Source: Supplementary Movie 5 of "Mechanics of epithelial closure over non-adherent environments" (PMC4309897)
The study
The authors print patterns of fibronectin, a matrix protein that cells adhere to, and block the unprinted areas with the non-adhesive polymer Pluronics. They seed human HaCaT keratinocytes on the pattern and film how the sheet behaves around areas where cells cannot attach.

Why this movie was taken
It is part of a set in which the size and shape of the non-adhesive area are varied. Here the areas are long ellipses, minor axis about 100 µm and major axis about 1,000 µm, so boundary curvature differs between the tips and the long sides. No drug or knockdown is mentioned. Phase contrast shows the cells; red is the fibronectin-coated region and the dark ellipses are non-adhesive. Two ellipses are partly in view, each with its left tip visible. A round dark area at the bottom edge is not described in the caption. The printed clock runs from 00:00 to 44:00 hrs over 67 frames (about 40 min per frame if evenly spaced). Scale bar 50 µm.

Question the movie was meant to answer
Does the position of the cell edge change along the boundary of an elliptical non-adhesive area over time, and does any change depend on the local curvature?

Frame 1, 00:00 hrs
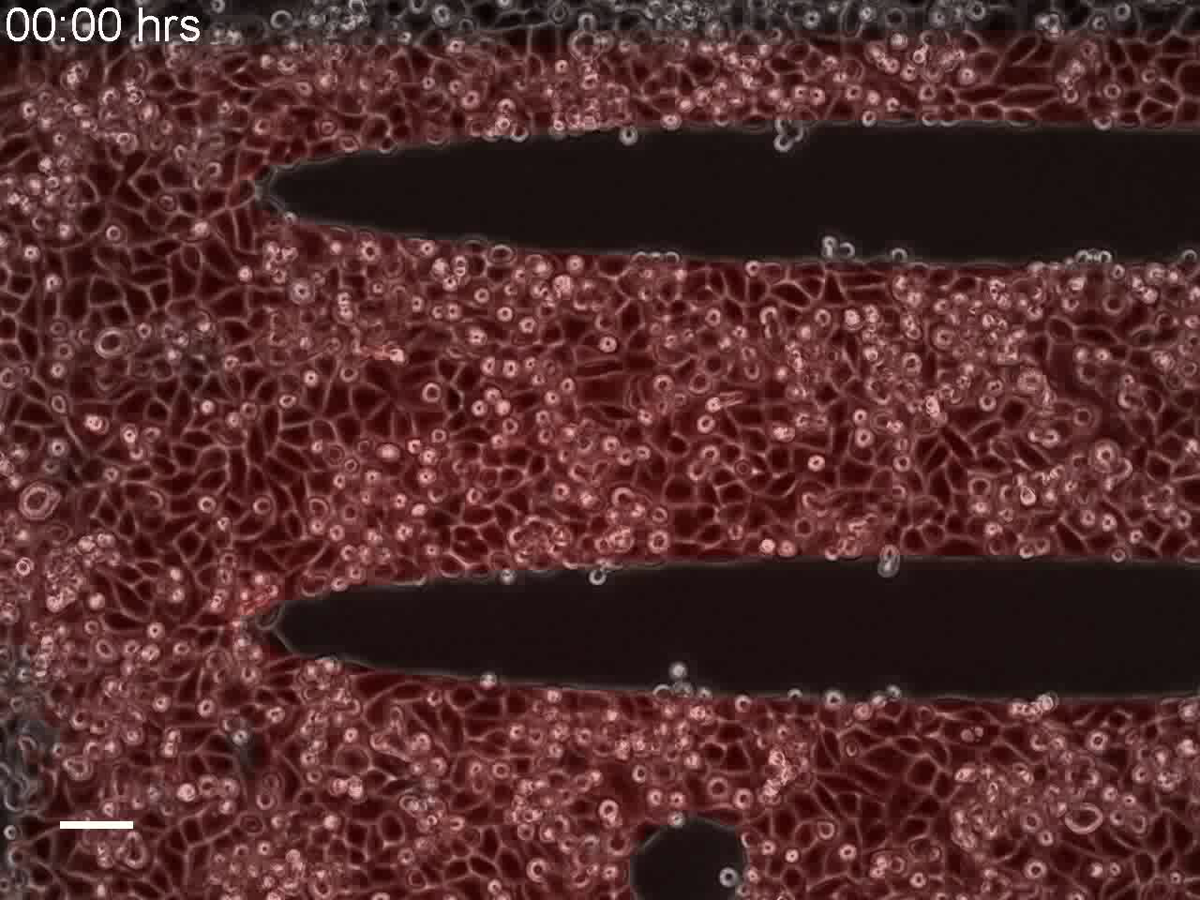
The HaCaT keratinocytes form a confluent sheet, held to fibronectin by integrins and to one another by cadherin junctions and desmosomes coupled to their cytoskeletons. Normally, cells at a free edge advance by pushing out lamellipodia and pulling on new matrix adhesions. Pluronics should deny them that traction, so any advance over the ellipses would have to come from forces carried through the sheet itself. In other epithelia, a contractile actomyosin cable along a gap edge pulls inward more strongly where the edge is more curved. The ellipse tests this: from its dimensions, the ideal tip radius is only about 5 µm, smaller than a cell, while the mid-sides are almost straight.

At 00:00 the sheet is continuous up to the fibronectin boundary, with cobblestone cell outlines, and its edge follows the long sides closely. At both tips, cell outlines without fibronectin signal appear to cut across the narrow end, so a few cells may already span it. Many bright, rounded cells lie over the sheet and a few at the gap edges; most are probably unspread or loosely attached, though some could be dividing or dying. The ellipse interiors are essentially cell-free, consistent with effective blocking. Phase contrast cannot show whether an actin cable is present.

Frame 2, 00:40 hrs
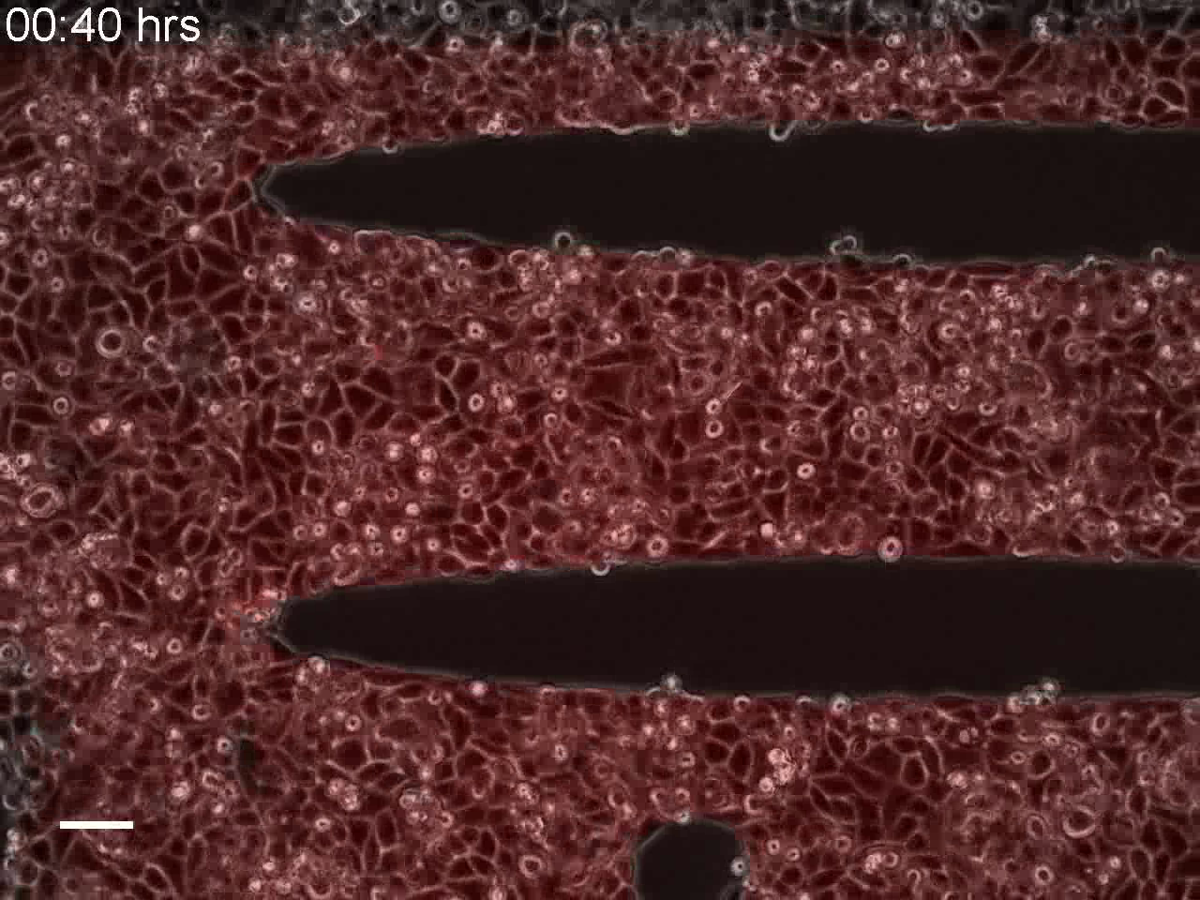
The sheet's free edge essentially holds its position over these 40 minutes, both along the nearly straight sides and at the tips. This fits with Pluronics denying the edge cells traction. It does not argue against curvature-driven pulling, because any early advance at a tip could be smaller than one cell. Cells still border the narrow ends, with rounded cells clustered at the lower tip, but none visibly extends farther into the gap.

The clearer change is within the sheet, where many bright, rounded cells are gone and some of their patches now look flatter and less refractile. Probably some loosely attached cells are spreading and wedging between their neighbours, which would raise local crowding, while others have drifted off. Frames 40 minutes apart cannot tell these fates apart. The cobblestone outlines persist but have partly rearranged, so the confluent keratinocytes are still shifting and changing shape while the boundary stays put.

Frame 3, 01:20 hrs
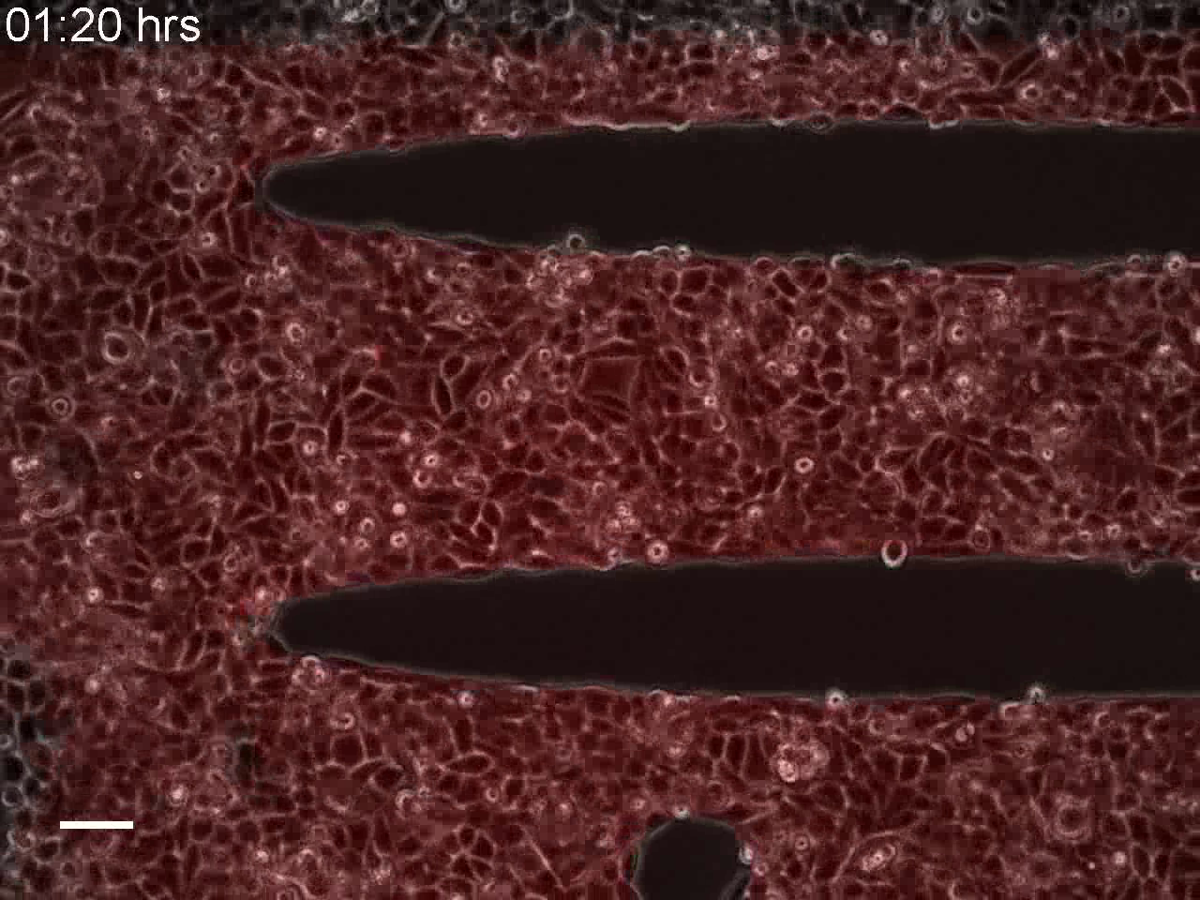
The sheet keeps settling into a flatter monolayer while its free edge stays pinned near the fibronectin boundary of both ellipses. Rounded, refractile cells thin out again, and flat cell outlines now fill much of the space where they sat. This suggests more late spreading and integration, although some may have washed away. A few persist: a clump below the lower ellipse stays rounded, and the cluster on that ellipse's lower side shrinks to about one cell. A single rounded cell on the opposite side still overhangs the gap without spreading, as expected where Pluronics offers no adhesion.

The first move over Pluronics shows at the small round gap instead, where one flank of the edge now cuts across the curve as a nearly straight band, leaving roughly 10 µm of fibronectin-free substrate behind it. Edge tension or a few bridging cells could do this. The long sides of the ellipses show no coherent advance. At the upper tip, the angular cell outline now looks like a smoother arc, while the lower tip remains irregular. Tension along the tip cells' edges could round the corner this way, but the shift is only a few micrometres, so ordinary cell rearrangement explains it equally well.

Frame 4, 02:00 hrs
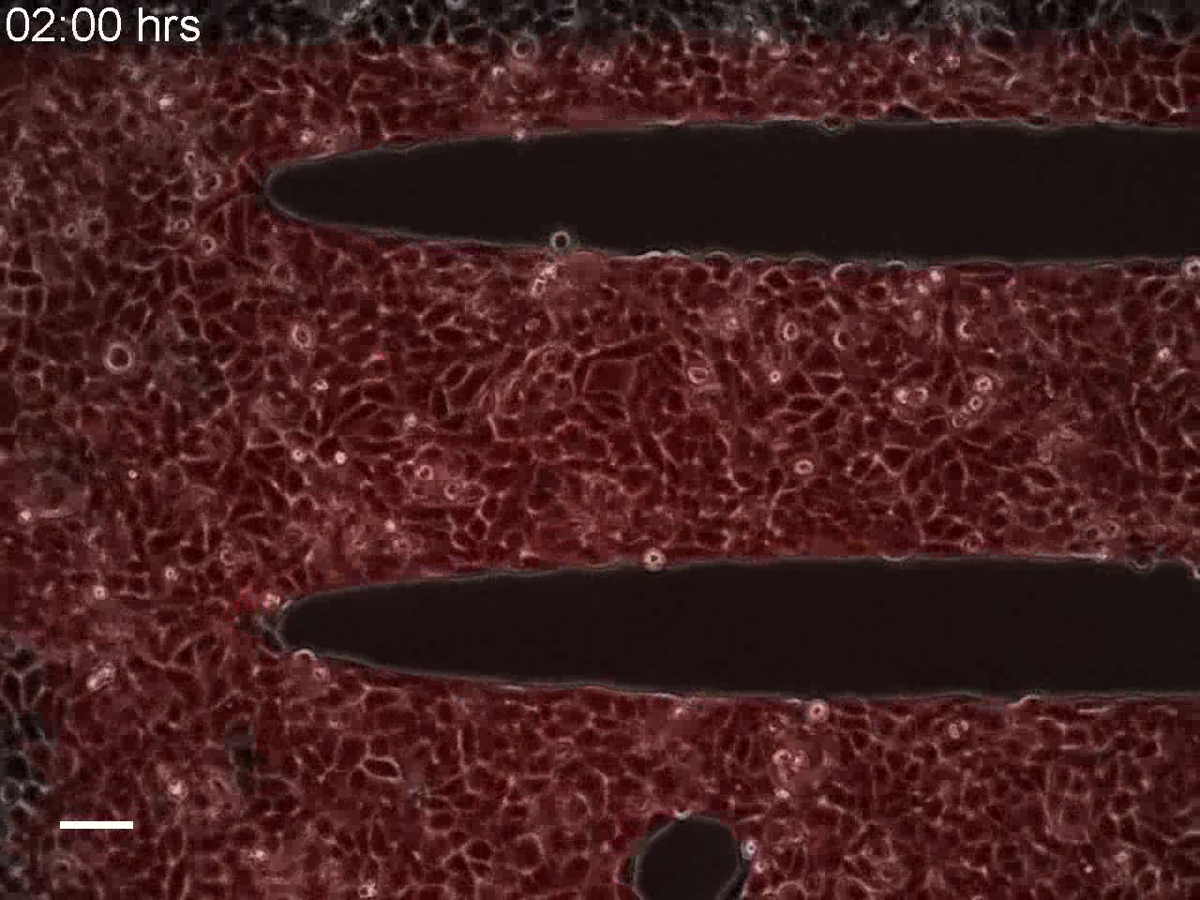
The keratinocytes continue consolidating into a monolayer, and the lower tip's edge now rounds off as the upper one did earlier. Its angular notch has become a smoother arc, with cell outlines still crossing the narrow end. Tension along linked edge cells would favour this shape, since a sharp corner carries unbalanced pull. However, the shift is only a few micrometres, so reshaping of one or two cells would also explain it. The long sides stay pinned, so any curvature effect remains tentative.

Within the sheet, rounded cells become sparser and continuous polygonal outlines fill more of the space, while the clump below the lower ellipse breaks down to a few cells. The cell overhanging that ellipse is gone, leaving a low bulge at the edge: it may have flattened into the margin or detached. On the opposite side, a rounded cell now sits farther back on the fibronectin. Another beside the upper ellipse remains round over Pluronics, consistent with poor adhesion there.

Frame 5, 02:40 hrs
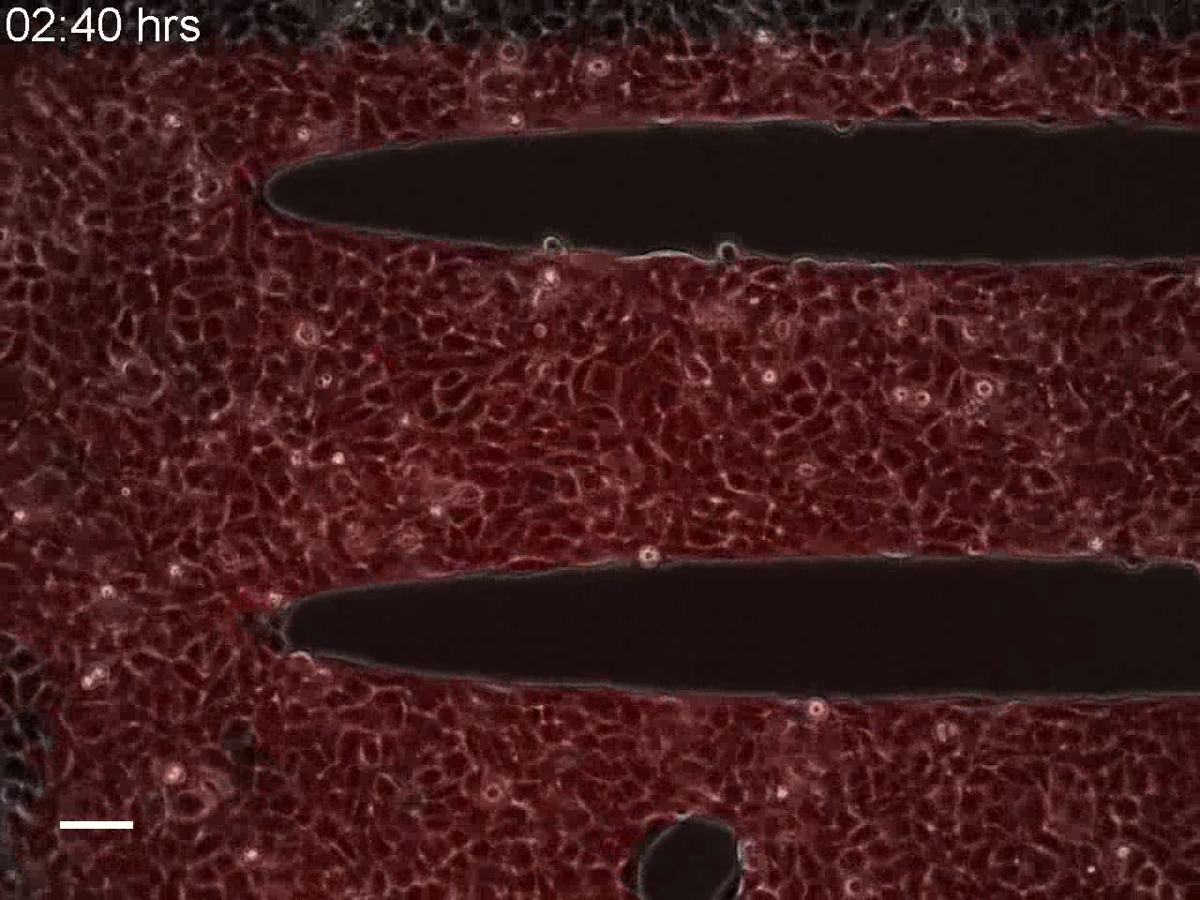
The sheet is still mostly remodelling internally, with its edge pinned along the long sides. At the lower tip, the crossing cells present a slightly blunter front, perhaps a few micrometres farther into the gap, while fibronectin-free substrate remains visible beneath or behind them. Those cells probably hang from neighbours anchored on either side, so junctional tension could hold them over Pluronics. The upper tip barely moves, however, so this is at most a hint of a curvature effect.

Along the upper ellipse's lower side, one rounded cell keeps its place and a second now bulges over the gap farther along. It could be rounding for division, being squeezed out, or an unattached cell that drifted there; one frame cannot separate these.

Rounded cells become sparser again. Left of the ellipses, a large refractile cell gives way to a broader, dimmer outline, consistent with flattening into the sheet, while surrounding polygonal outlines continue to rearrange.

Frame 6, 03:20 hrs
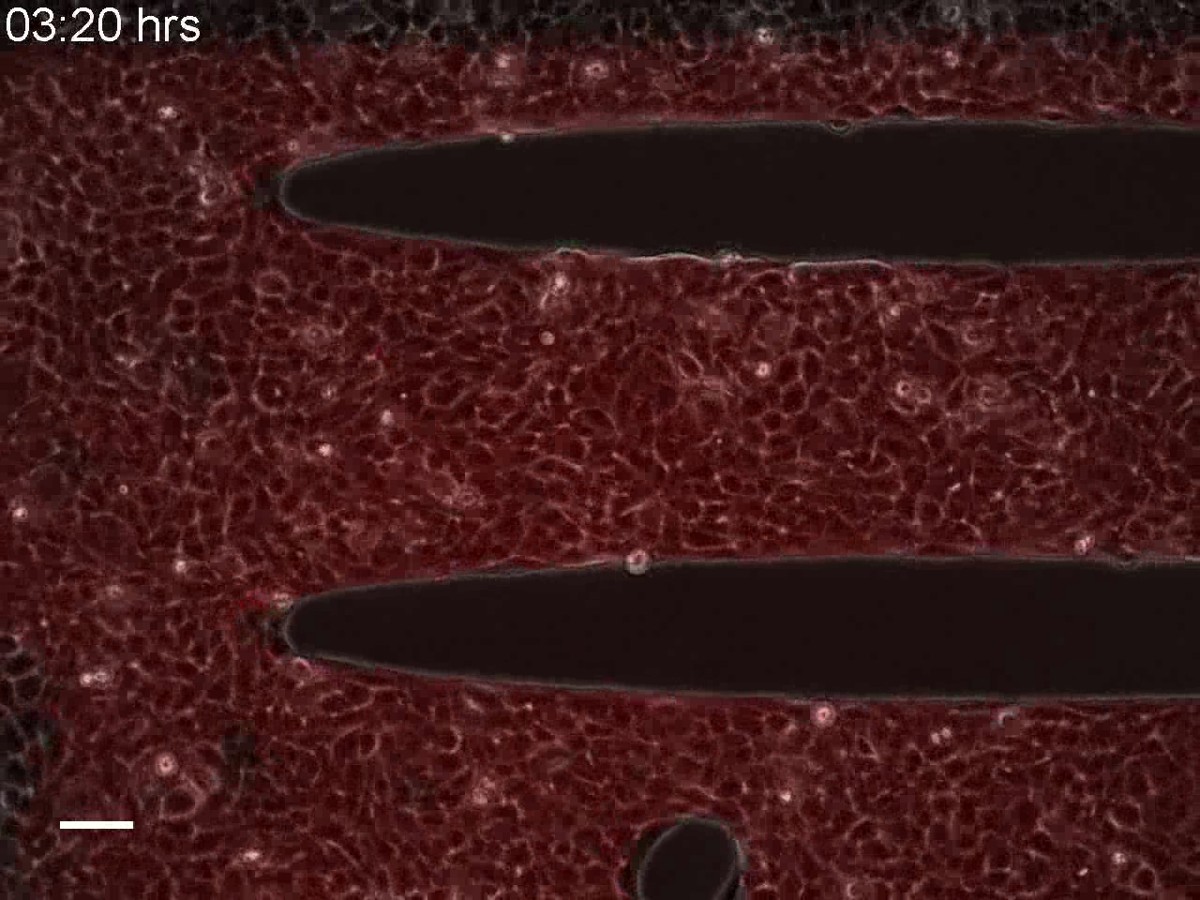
The sheet makes its first clear move over an ellipse at the upper tip, where the linked edge cells advance about 10 µm over Pluronics, close to a cell width, and their front becomes a blunter arc. Fibronectin-free substrate now shows more plainly beneath or behind them, so these cells are probably suspended from anchored neighbours. The lower tip, which edged forward earlier, hardly moves, and the long sides stay pinned. With the round gap's edge already cutting across one flank, this strengthens the hint of a curvature effect and suggests that curved edges advance in uneven steps. Tension along a strongly curved edge, perhaps from an actomyosin cable, would pull inward most here, but crowding could also push cells across, and only one tip moved.

The two rounded cells on the upper ellipse's lower side have given way to low bulges, probably by flattening into the margin, though loss is possible. A rounded cell on the facing side of the lower ellipse persists, still unspread and now overhanging the gap slightly more.

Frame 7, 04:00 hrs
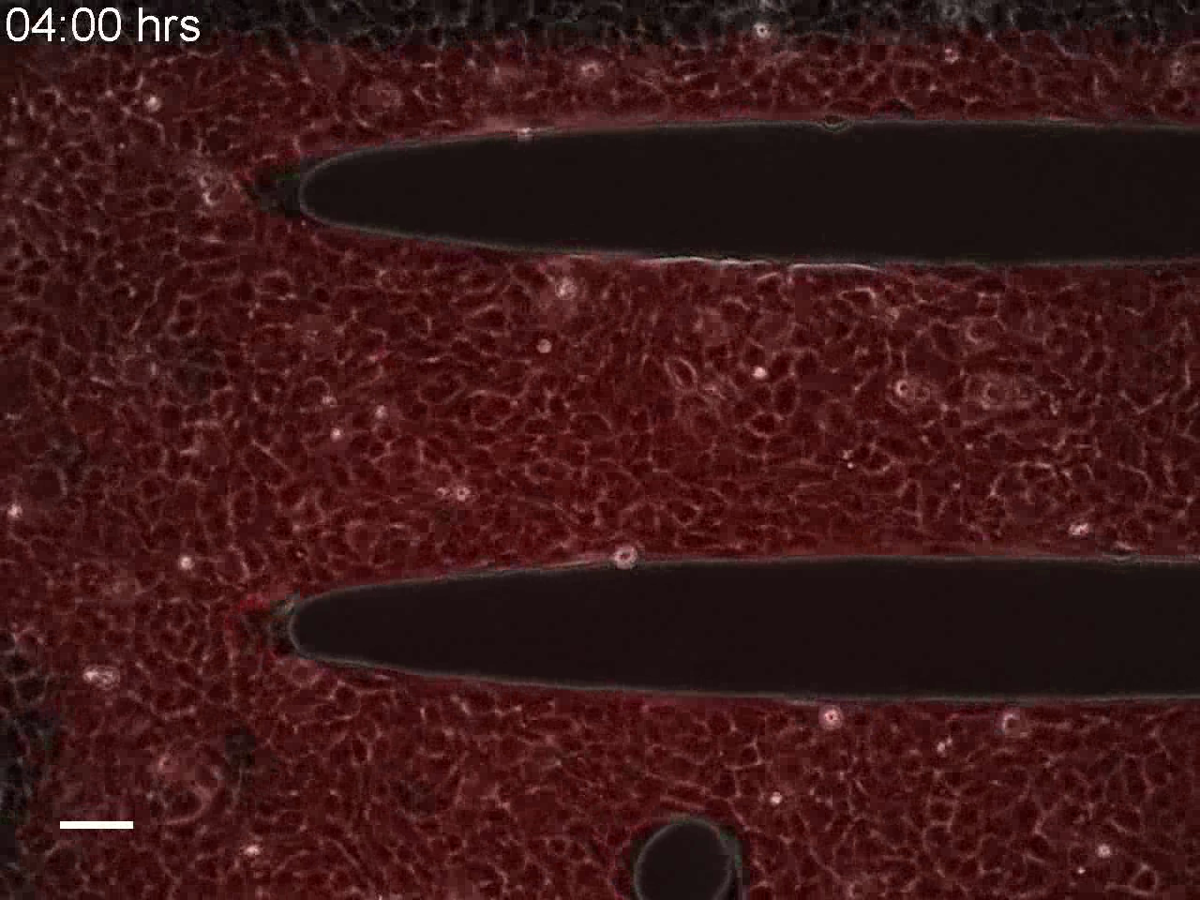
The linked edge cells keep moving over Pluronics at the upper tip, gaining roughly another 13 µm, while the lower tip gains only about 5 µm. Both long sides stay pinned. A second successive step at the upper tip makes chance reshaping of one cell less likely and strengthens the case for curvature dependence. The front remains a smooth arc, with a longer fibronectin-free stretch behind it and no obvious lamellipodia, so the cells probably form a suspended bridge anchored at its flanks. A contractile cable would fit this shape, but crowding from behind could contribute. As the bridge moves into the wider part of the ellipse, its arc flattens, so a curvature-driven pull should weaken.

The low bulges on the upper ellipse's lower side have smoothed into the margin, so tension or flattening may be evening out that edge without advancing it. The rounded cell on the facing side of the lower ellipse shifts several micrometres along the boundary, still unspread.

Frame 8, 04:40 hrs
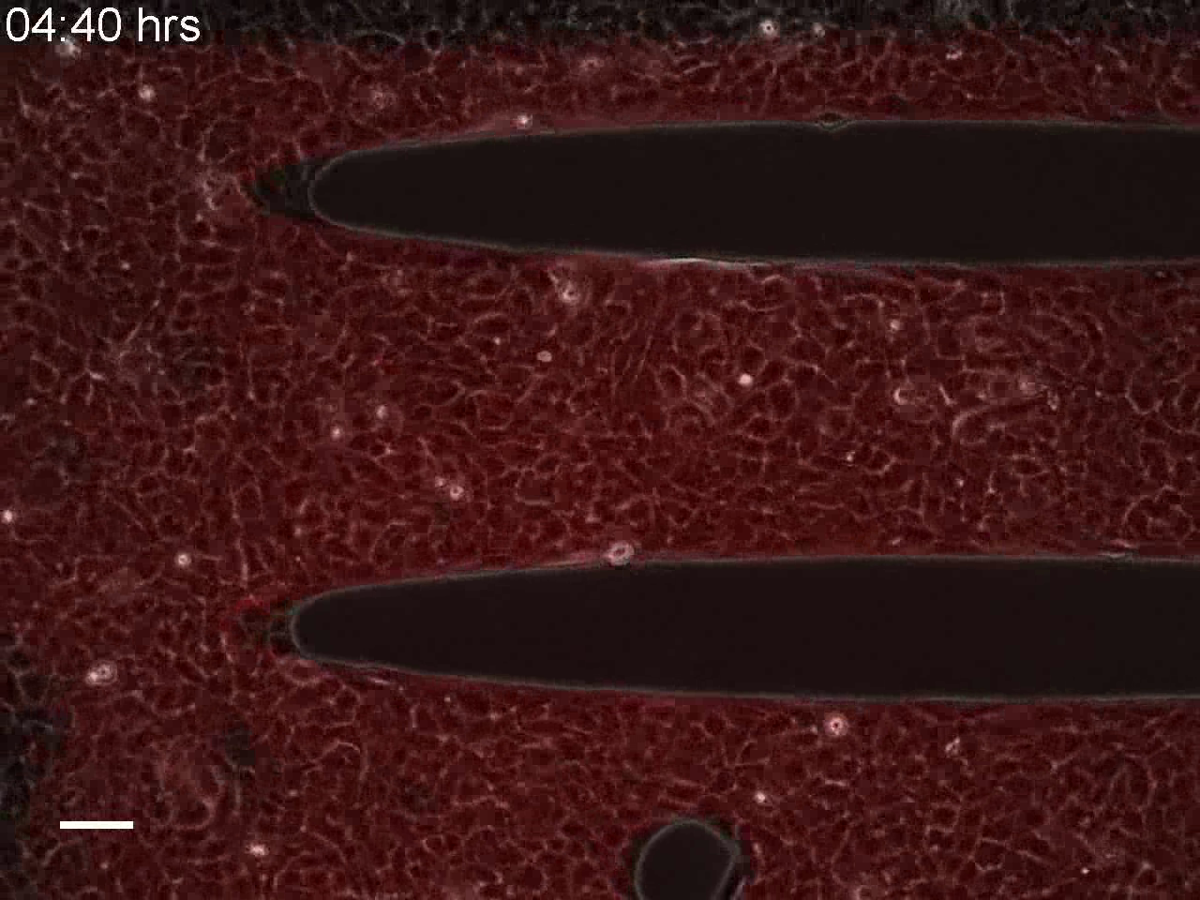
The linked edge cells at the upper tip advance over Pluronics for a third interval, but more slowly, by about 8 µm against roughly 13 µm before. The front is still a smooth arc with no visible lamellipodia, and the fibronectin-free stretch behind it is now about 40 µm long and filled with cells. That suggests a suspended sheet several cells deep, probably held by junctions to anchored neighbours. Its arc radius is now roughly 20 µm, so slowing fits a weakening curvature-driven pull, though one shorter step could equally be irregular movement. The lower tip barely moves although its front is similarly curved, so curvature alone does not set the pace; local anchorage or crowding probably matters too.

Both long sides remain pinned. The rounded cell on the lower ellipse's upper side stays unspread but shifts slightly back toward the sheet. Within the monolayer, outlines keep rearranging, and one of two rounded cells below that ellipse is no longer distinguishable, having flattened or left.

